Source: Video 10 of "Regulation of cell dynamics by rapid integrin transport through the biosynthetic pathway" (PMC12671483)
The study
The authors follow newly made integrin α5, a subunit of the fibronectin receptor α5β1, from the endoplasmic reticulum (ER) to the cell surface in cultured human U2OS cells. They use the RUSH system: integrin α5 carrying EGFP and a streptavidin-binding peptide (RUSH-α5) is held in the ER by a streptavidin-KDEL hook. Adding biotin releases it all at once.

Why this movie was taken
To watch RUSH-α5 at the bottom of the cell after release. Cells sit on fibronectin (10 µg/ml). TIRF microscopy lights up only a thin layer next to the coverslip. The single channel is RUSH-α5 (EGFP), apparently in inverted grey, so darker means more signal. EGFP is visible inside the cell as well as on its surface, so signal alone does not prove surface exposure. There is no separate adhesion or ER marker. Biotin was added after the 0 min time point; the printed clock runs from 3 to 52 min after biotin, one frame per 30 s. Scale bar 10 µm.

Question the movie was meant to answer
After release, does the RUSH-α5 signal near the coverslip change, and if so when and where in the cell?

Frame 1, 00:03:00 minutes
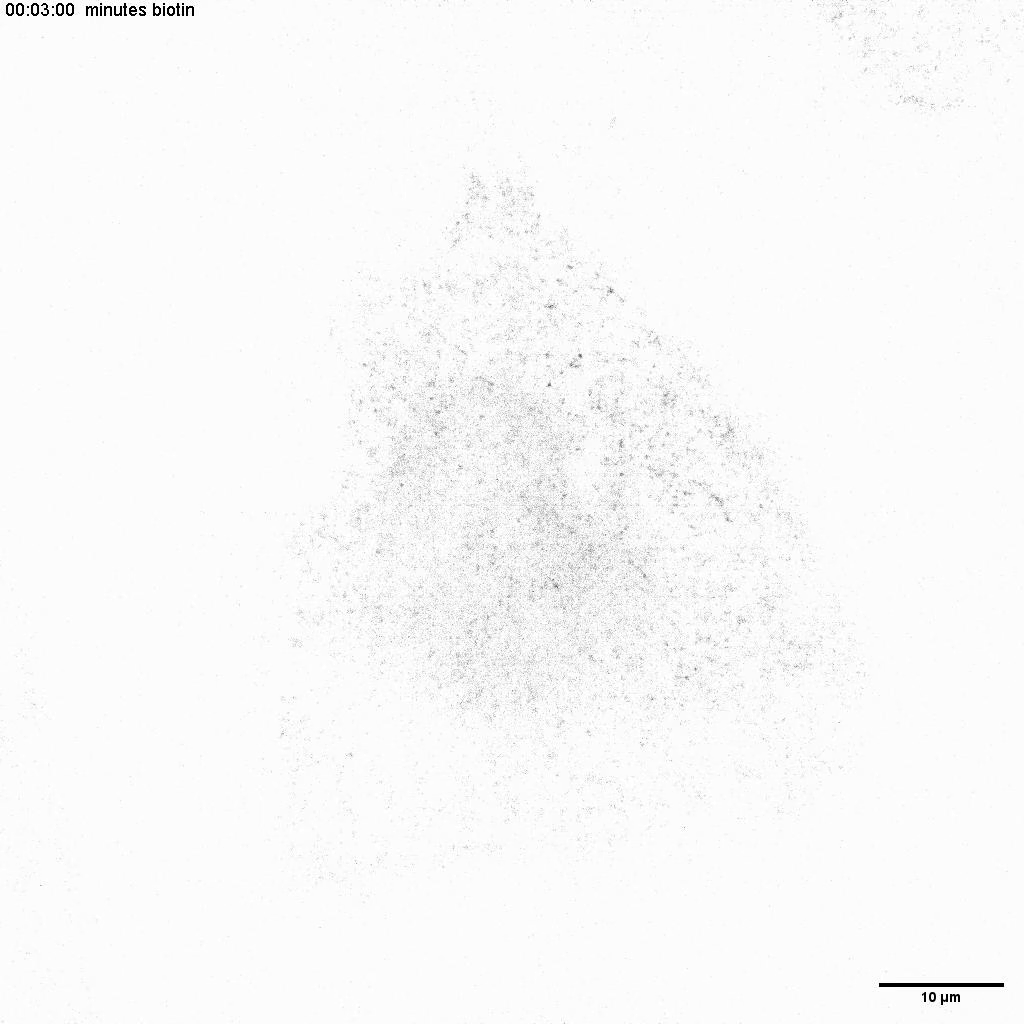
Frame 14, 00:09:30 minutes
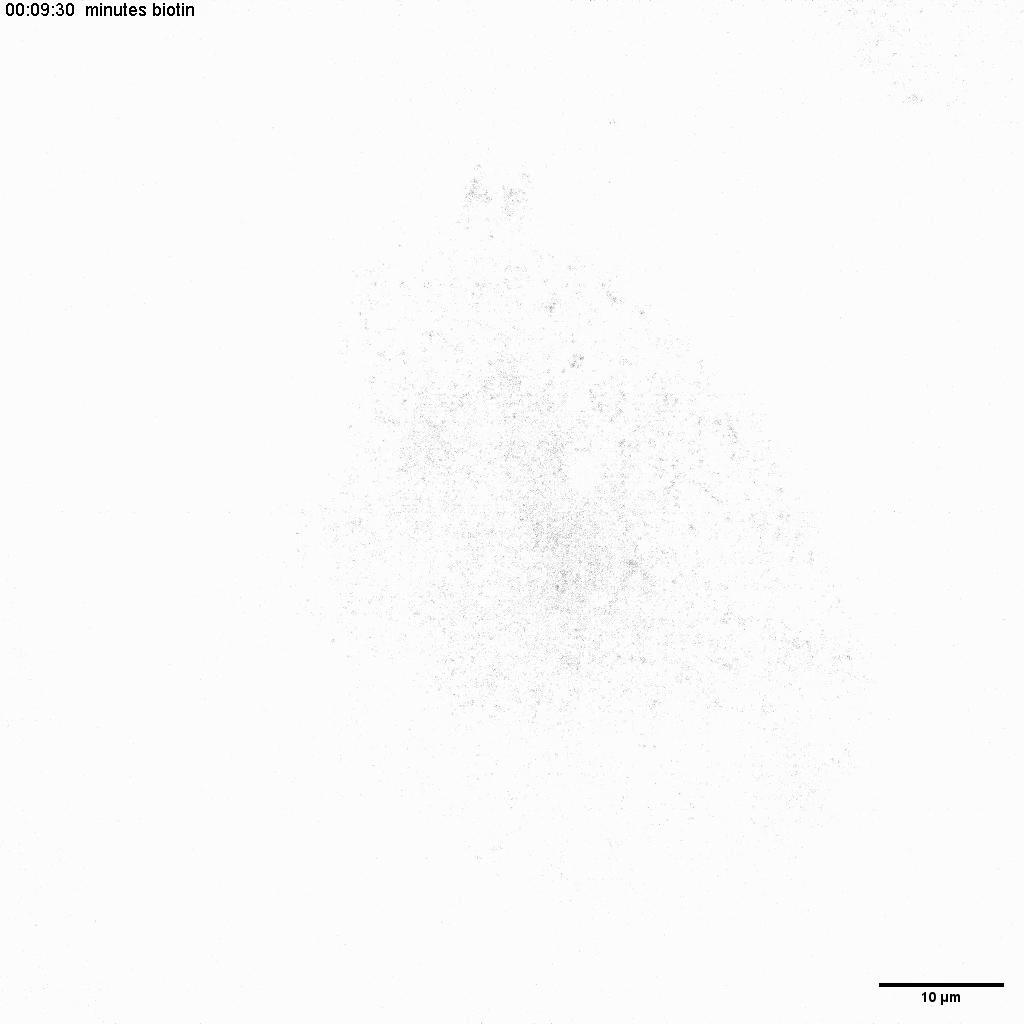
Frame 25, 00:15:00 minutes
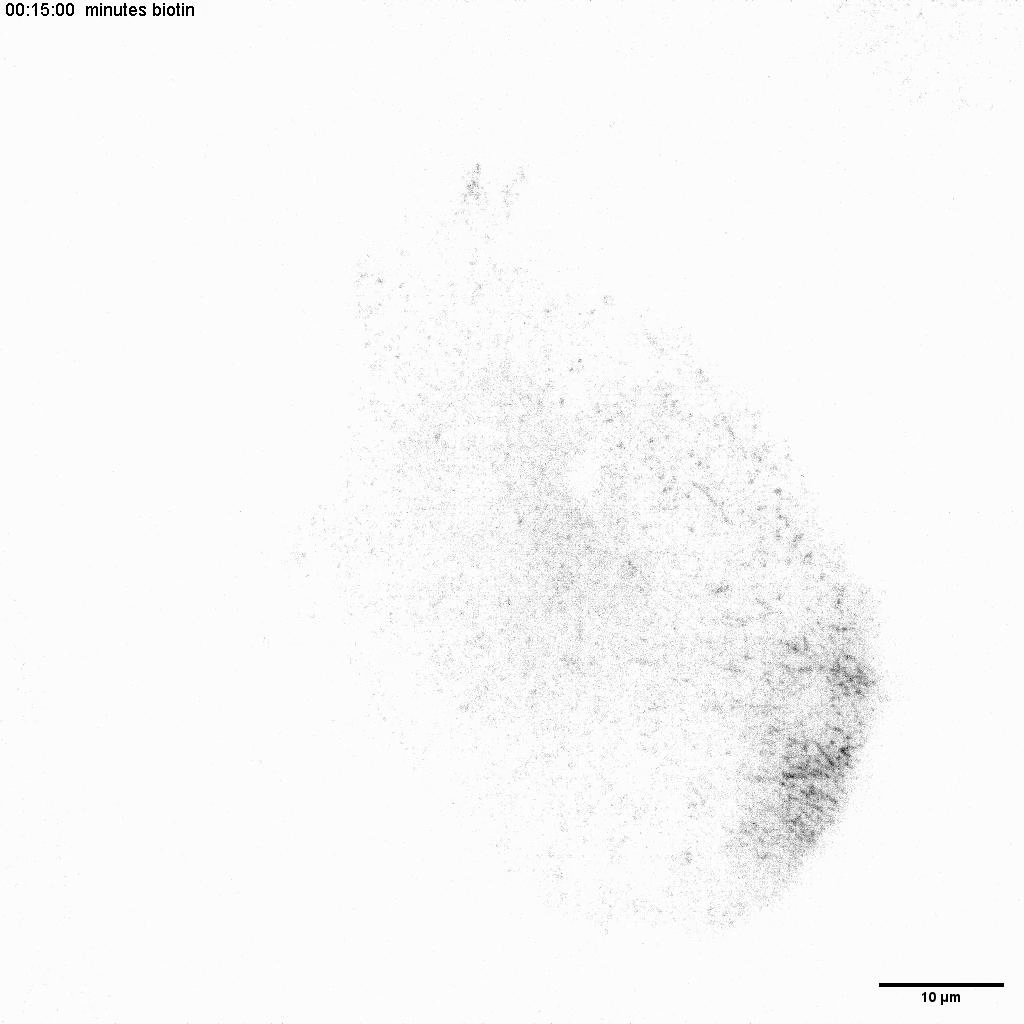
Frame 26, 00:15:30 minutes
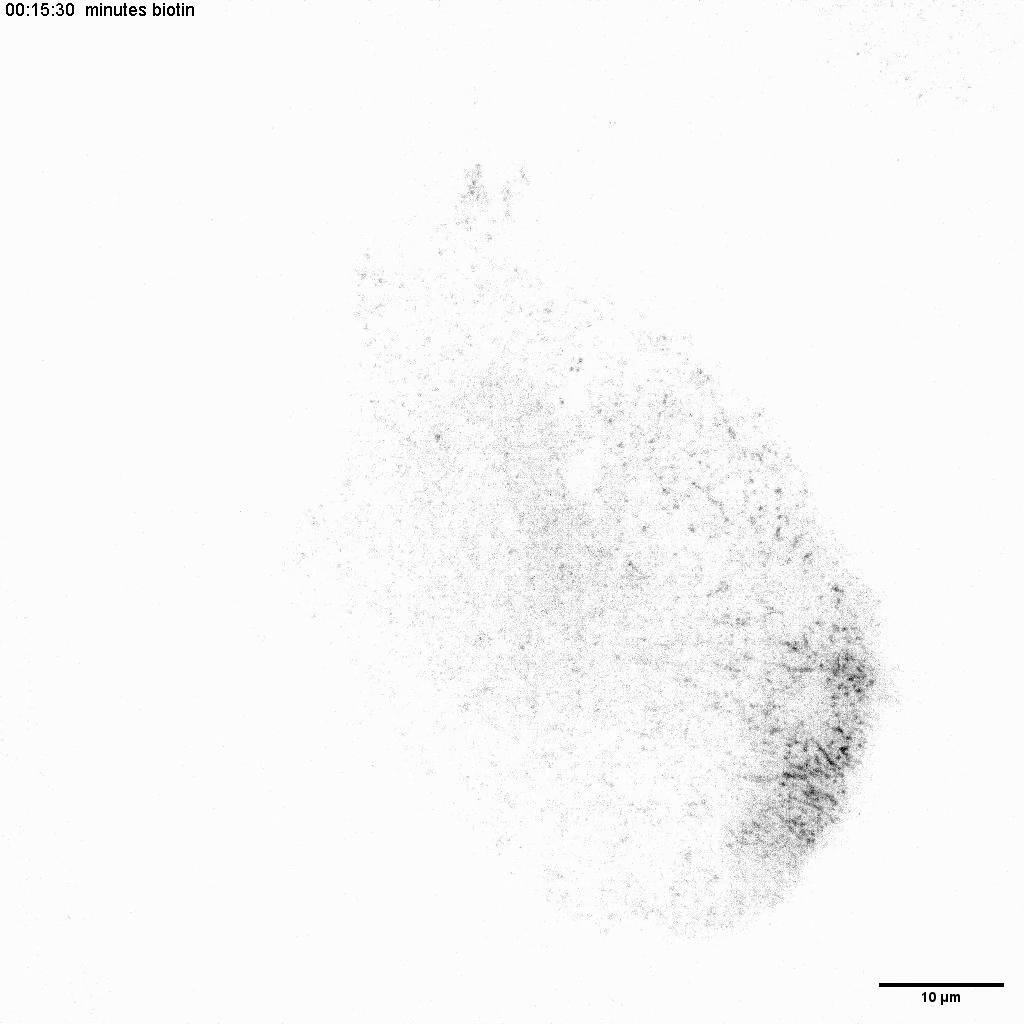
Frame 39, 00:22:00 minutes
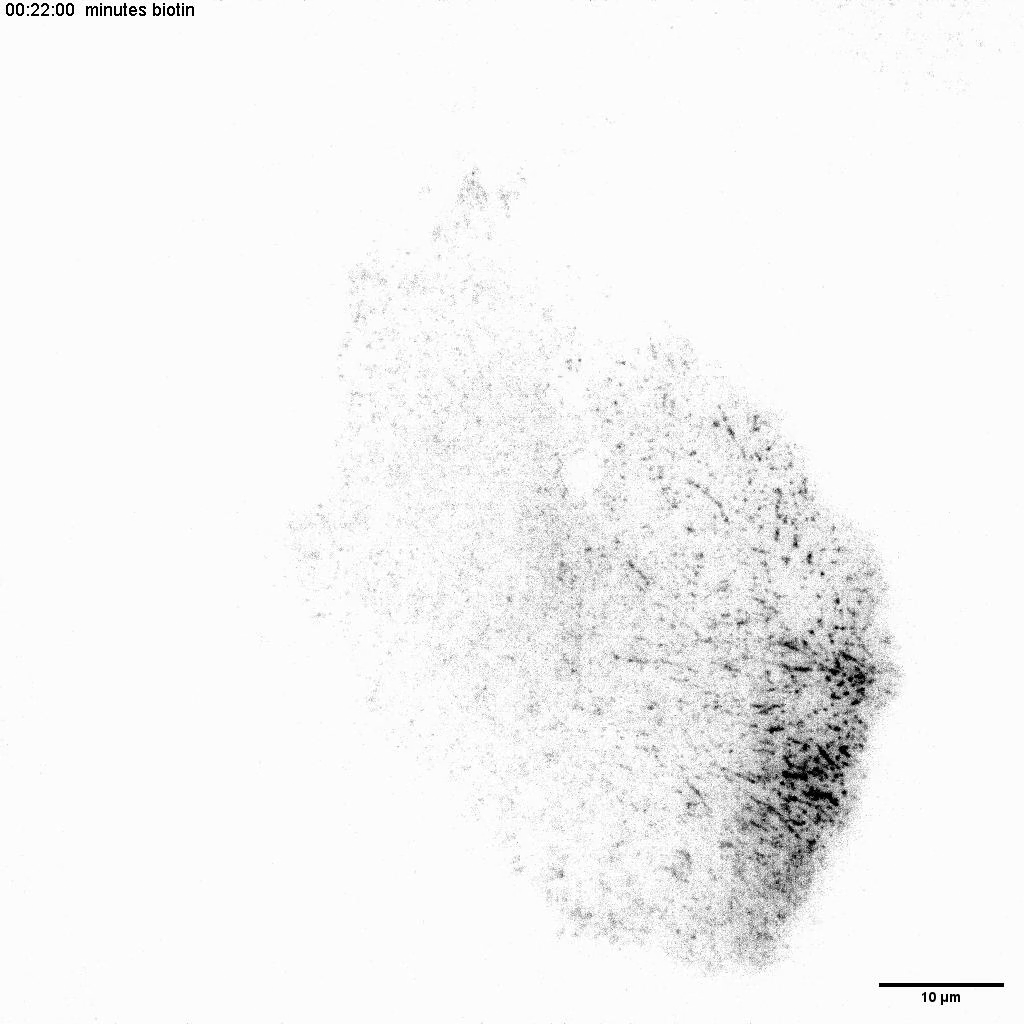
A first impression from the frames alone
Released α5 first gathers at one peripheral sector, with little matching rise beneath the centre. Seen: faint margin patches at about 10-12 min darken steeply by 13-15 min into inward-pointing streaks, while the central haze rises little and the opposite margin stays sparse. No spreading front or carrier track links centre to edge at 30 s sampling. Established: conventional delivery through the Golgi can be fast, and post-Golgi carriers can fuse near adhesions. Inference: delivery, or delivery plus capture, is restricted to one sector from the start. This could be targeted exocytosis, or local exit from peripheral ER. The movie cannot separate these routes.

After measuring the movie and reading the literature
New integrin first appears at one cell edge
In the one cell filmed, newly made fibronectin receptor brightens first along the side of the cell's underside that later pushes forward, a result the paper itself reports and prints from this same movie.

In the one cell filmed here, newly made integrin α5 freed from the ER brightens first along one side of the underside, the side that later advances. This is seen, 1 of 1. The cause is not tested by this movie, which has no membrane, adhesion or ER marker, no receptor trap and no pH-sensitive tag.

The upper patch climbs from 4.8 grey levels at 11 min to 42.4 at 15 min, while the centre goes from 12.0 to 15.7 and the left margin from 4.2 to 4.4. Five of 24 margin sectors hold 83% of the margin's gain at 12-13 min. Background is constant, so display changes do not explain it, but clipping of faint pixels could hide an even, weak arrival.

The first reading needs a correction. Within the sector, filling is faster at the edge: 25% of plateau comes at 14.5 min there and 18.5 min 12-18 um inside. Yet detectable onset is at 10-11 min at all depths, so this is graded filling and not proof of a moving front. On the opposite side, the interior starts near 13 min, before the edge.

Other movies narrow the claim. One-sided loading was clear in 1 of 5: video 7, with receptor trapped, from about 20 min. Video 6 loads most of the margin, video 4 late, videos 5 and 9 in several sectors. A sharp single sector at 11-15 min was seen in 1 of 6 movies.

One test came out against an α5-specific reading. In video 5 the unrelated cargo CD59 rises in the same sectors at 13-20 min in 2 of 2 fibronectin cells. The movie's colours mix the channels, so this is not decisive, but unmixing did not remove it. Video 9's ER marker barely moves where α5 rises, which argues against simple thickening. I therefore keep polarised arrival plus capture at about 70%, without claiming it is special to α5.

The route is open. The authors favour a small Golgi-bypassing pool, from Golgicide A (Fig. 5A,B) and adhesion dependence (Fig. S4F). Fast Golgi delivery to adhesions, known for other cargoes (PMC6605799), is a serious rival.

The finding is not new: the paper states it and Fig. 4B prints this cell. Only the sector share, the onset times and the graded filling are added, from one cell. Interest is low.

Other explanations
1) Fast Golgi route with carriers fusing near front adhesions, about 45% as main source of the 11-15 min signal. For: Golgi-like clusters bright by 4.5-5 min in videos 5 and 9; known hotspots for other cargoes; CD59 rising alongside α5 in video 5. Against: Golgicide-insensitive early gain; CD59 absent from FN lines at 10 min (Fig. 4C).
2) Broad arrival, then capture by adhesions in one sector, about 30% as main cause. For: streaked end pattern; α5 clusters on FN while CD59 spreads (Fig. 1D; Fig. S2C); interior rise near 13 min even on the opposite side; clipping could hide a faint pool. Against: opposite margin flat to 15 min; video 7 polarises with trapping, though late.
3) Sector moving closer to the glass, or more membrane there, about 15% as main cause. For: footprint gains about 3-5 um in these sectors between 9.5 and 15.5 min, an edge set by brightness; no membrane marker in this movie; in video 5 a second cargo rises too. Against: fold gains of 24-93 within 6 um of the edge (inflated by the floor), streaks, and in video 9 ER stays within about 3 levels where α5 gains 20-29; ER is not a membrane marker for the lamella.
4) Local exit from peripheral ER, about 20%, overlapping with bypass; speculation by the authors, untested.
5) Focus or display artefact, under 3%: flat background, one sector only.
Not exclusive; they do not sum to 100%.

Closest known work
PMC12671483 (source paper; opened): same movie, same result, same polarised-delivery reading, plus a Golgi-bypass proposal. Left as new: only the measured sector share, onset times and graded filling in one cell.
PMC6605799, Fourriere 2019 (opened at passages): nearest other paper. Same: RUSH with SPI and TIRF shows exocytosis at hotspots by focal adhesions for several cargoes, not all adhesions being hotspots. Differs: other cargoes, HeLa cells in the TIRF figure read, RAB6 post-Golgi carriers; the passages read describe no single protruding sector.
PMC6070338 (search abstract only): TGN-derived Rab6 carriers to focal adhesions; no α5.
PMC5122980 (search abstract only): polarised recycling of active α5β1 in endothelial cells; recycling, not first delivery.

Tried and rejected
Display or focus change as cause: rejected. Viewer gain 2 washed out the inverted greys; unused. Edge advance as cause or consequence: cannot be ordered, because the edge is defined by brightness. Centre-to-edge travelling front: not found. Video 5 CD59 control: run, came out against α5-specific location, but the movie's colours mix the channels (red and blue correlate at 0.99, green and magenta at 0.96; fine texture at 0.98 at 5 min falling to 0.76 at 38 min) and the unmixing is crude. The collagen cell in a check was not segmented (the mask filled the box), so its numbers are discarded. Video 9 ER control: sectors at 225-315 degrees discarded, where ER and green rise near printed labels. Video 7: only side and timing used, since its colours are a look-up table.

